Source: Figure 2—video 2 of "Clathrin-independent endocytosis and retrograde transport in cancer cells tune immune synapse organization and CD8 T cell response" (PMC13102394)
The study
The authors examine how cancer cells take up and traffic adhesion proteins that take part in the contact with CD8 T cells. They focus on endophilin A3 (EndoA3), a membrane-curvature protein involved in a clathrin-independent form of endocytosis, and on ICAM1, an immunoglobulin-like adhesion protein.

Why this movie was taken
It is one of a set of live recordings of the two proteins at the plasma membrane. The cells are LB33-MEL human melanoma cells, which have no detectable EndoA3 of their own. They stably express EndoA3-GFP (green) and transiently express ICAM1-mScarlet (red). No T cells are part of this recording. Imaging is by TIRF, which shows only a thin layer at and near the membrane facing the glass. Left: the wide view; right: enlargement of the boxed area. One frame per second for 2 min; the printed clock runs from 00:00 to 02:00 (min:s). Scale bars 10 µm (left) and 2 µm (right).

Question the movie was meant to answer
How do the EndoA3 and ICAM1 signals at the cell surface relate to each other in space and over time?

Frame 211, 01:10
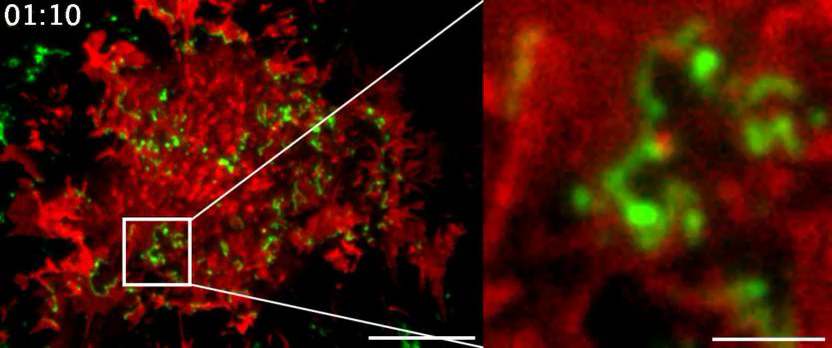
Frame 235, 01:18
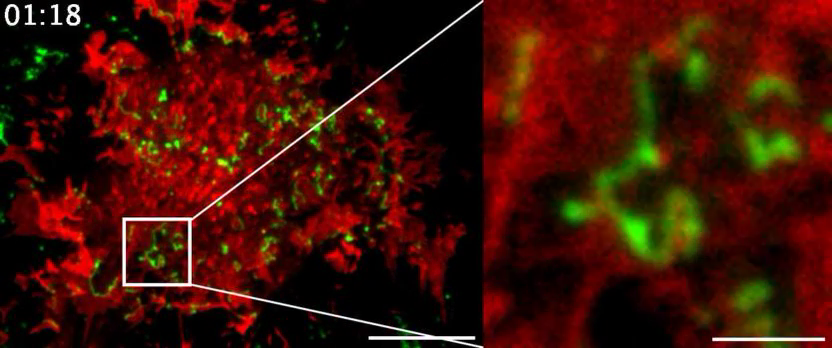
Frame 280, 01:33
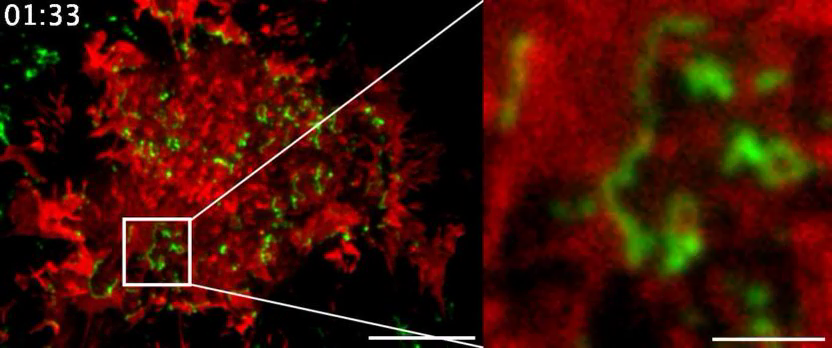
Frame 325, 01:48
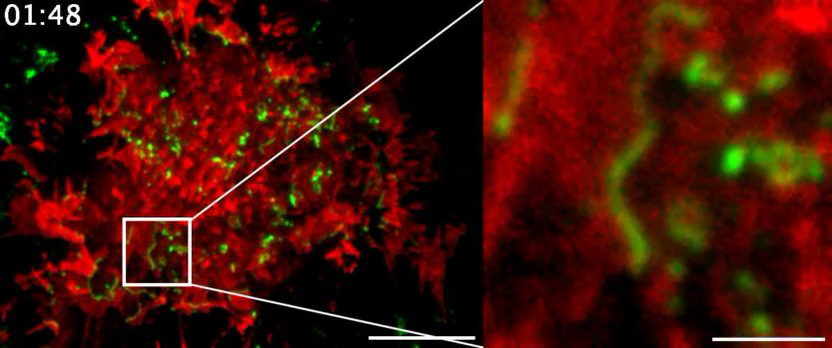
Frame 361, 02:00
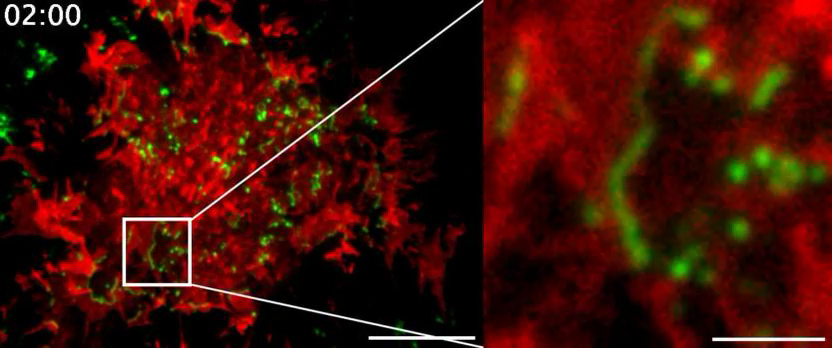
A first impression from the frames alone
An EndoA3-bordered loop encloses raised ICAM1, rounds up, and loses both signals in place. Seen: the loop closes around membrane with raised ICAM1 by about 78 s. It shortens into a ring by about 105-108 s, then EndoA3 and ICAM1 fade together at 110-120 s while ICAM1 nearby stays bright. Inference: a wide, slow EndoA3-coated invagination may carry ICAM1 inward. Its size (about 0.5-0.65 µm) and slow decline do not resemble a small diffraction-limited endocytic spot that leaves abruptly. Coat disassembly with ICAM1 spreading sideways remains possible, and this is one clear case.

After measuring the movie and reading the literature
Endophilin loop encloses ICAM1 patch, both fade
In one melanoma cell, a loop of endophilin A3 closes around a small membrane patch with raised ICAM1 and both signals then vanish, endophilin about six seconds before ICAM1; the paper itself arrows and describes this very event as uptake.

What cannot be tested comes first: the film has no depth, surface-access or inert-membrane signal, so inward transport of ICAM1 is inference. A shifted-channel ring test run on this enlargement found only six closed-hole frames and was uninformative.

What is seen is one event in one cell. At the foot of the EndoA3 string a hairpin bends around a strip of ICAM1-bearing membrane at 76-82 s, parts from the string near 84 s, becomes a faint ring and is nearly gone by 116-120 s. ICAM1 inside exceeds the surround by 44 grey levels at 76-86 s, matched at 0.2% of 410 placements; later contrast is matched at 5-12% and is unremarkable in this mottled cell. Green is not leaking into red. ICAM1 inside hardly rises; the membrane around it empties, so the loop borders a remnant rather than visibly gathering cargo.

The signals do not fade together. EndoA3 is half gone at about 111 s and ICAM1 at 117-118 s, a lag of 6.5 s (bootstrap 4.6-10.9), although the film ends during the ICAM1 loss. The drop is local (1.3% of 397 similar places) and without a visible halo.

EndoA3-bordered ICAM1 patches recur in 3 of 3 other movies opened, all chosen by the authors to show them. Loss of both in place recurs in 1 of 3, video 6, where the ring is gone by 90 s and ICAM1 stays until about 104 s. Video 5 has a ring lasting to the end and passes the shifted-red test. Video 1 speaks against any general order: ICAM1 contrast falls from 50 to 9 by 70 s while the ring persists, and returns after the ring goes. EndoA3 thus leaves first in 2 of 3 timed rings.

Inward movement is the simplest reading here, at about even odds. Sideways spreading after the rim comes apart, and local lift-off of the membrane, remain open.

The event is in the source paper. Figure 2B area 1 shows this field at 40-120 s with an arrow on this loop; the legend calls it gradual disappearance of EndoA3-enclosed ICAM1, and the text uses circular EndoA3 structures around ICAM1 as evidence of uptake. Figure 2-figure supplement 1 shows more cases. Outside it, the nearest opened paper, on EndoA3 and CD166, reports long-lived spots and tubular invaginations. What is left is timing detail from one event, contradicted in video 1.

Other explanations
(1) Rim disassembly, then ICAM1 spreads in the membrane, about 25%. For: EndoA3 goes first by about 6 s here; in video 1 ICAM1 is present again after the ring goes. Against: no halo in the radial profile, though dilution could fall below noise.
(2) The basal membrane patch lifts off or remodels; a remnant of a retreating ICAM1 sheet edge, about 15%. For: the surround emptied before and during closure; neighbouring voids change shape. Against: the final drop is local. Untested: needs a membrane marker.
(3) Chance overlap with mottled ICAM1, about 8%. For: late contrast is reached at 5-12% of random placements, and the hole test is null here. Against: 0.2% at 76-86 s.
(4) Bleed-through, bleaching, focus, display scaling, about 2%. Against: red excess at green peaks is near zero and the panel mean hardly changes.

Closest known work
Nearest: PMC13102394 (opened): the same event, arrowed and named. Left over: only measurements (surround empties rather than cargo gathering; EndoA3 leaves about 6 s before ICAM1), from one event.
PMC7081352 (opened by passages): EndoA3 and CD166/ALCAM by TIRF; EndoA3 spots become long-lived at CD166 clusters, with EndoA3-positive tubular invaginations by spinning disk; no ring in the passages read.
PMC12457278 (opened by passages): review naming ALCAM, L1CAM and ICAM1 as EndoA3 cargoes; no ring in the passages read.
PMC9054013 (opened by passages): FCHO/Eps15 ring corralling a central AP2/clathrin patch; same rim geometry, but smaller and clathrin-mediated.
Lemaigre 2023 (L1CAM) was not found in the open library, so not read.

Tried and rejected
Automatic outline of the ring after about 86 s merges with neighbouring green spots; fixed masks and radial profiles replaced it. 'The loop gathers ICAM1' is not supported: the surround empties. 'Both fade together' is rejected for this event. A general 'EndoA3 leaves first' rule is rejected: video 1 goes the other way. Shifted-red ring test: null in this movie (6 hole-frames, no track), positive in video 5. Bleed-through, bleaching and focus loss rejected. Searches returned no earlier EndoA3 ring report; weak evidence of absence.

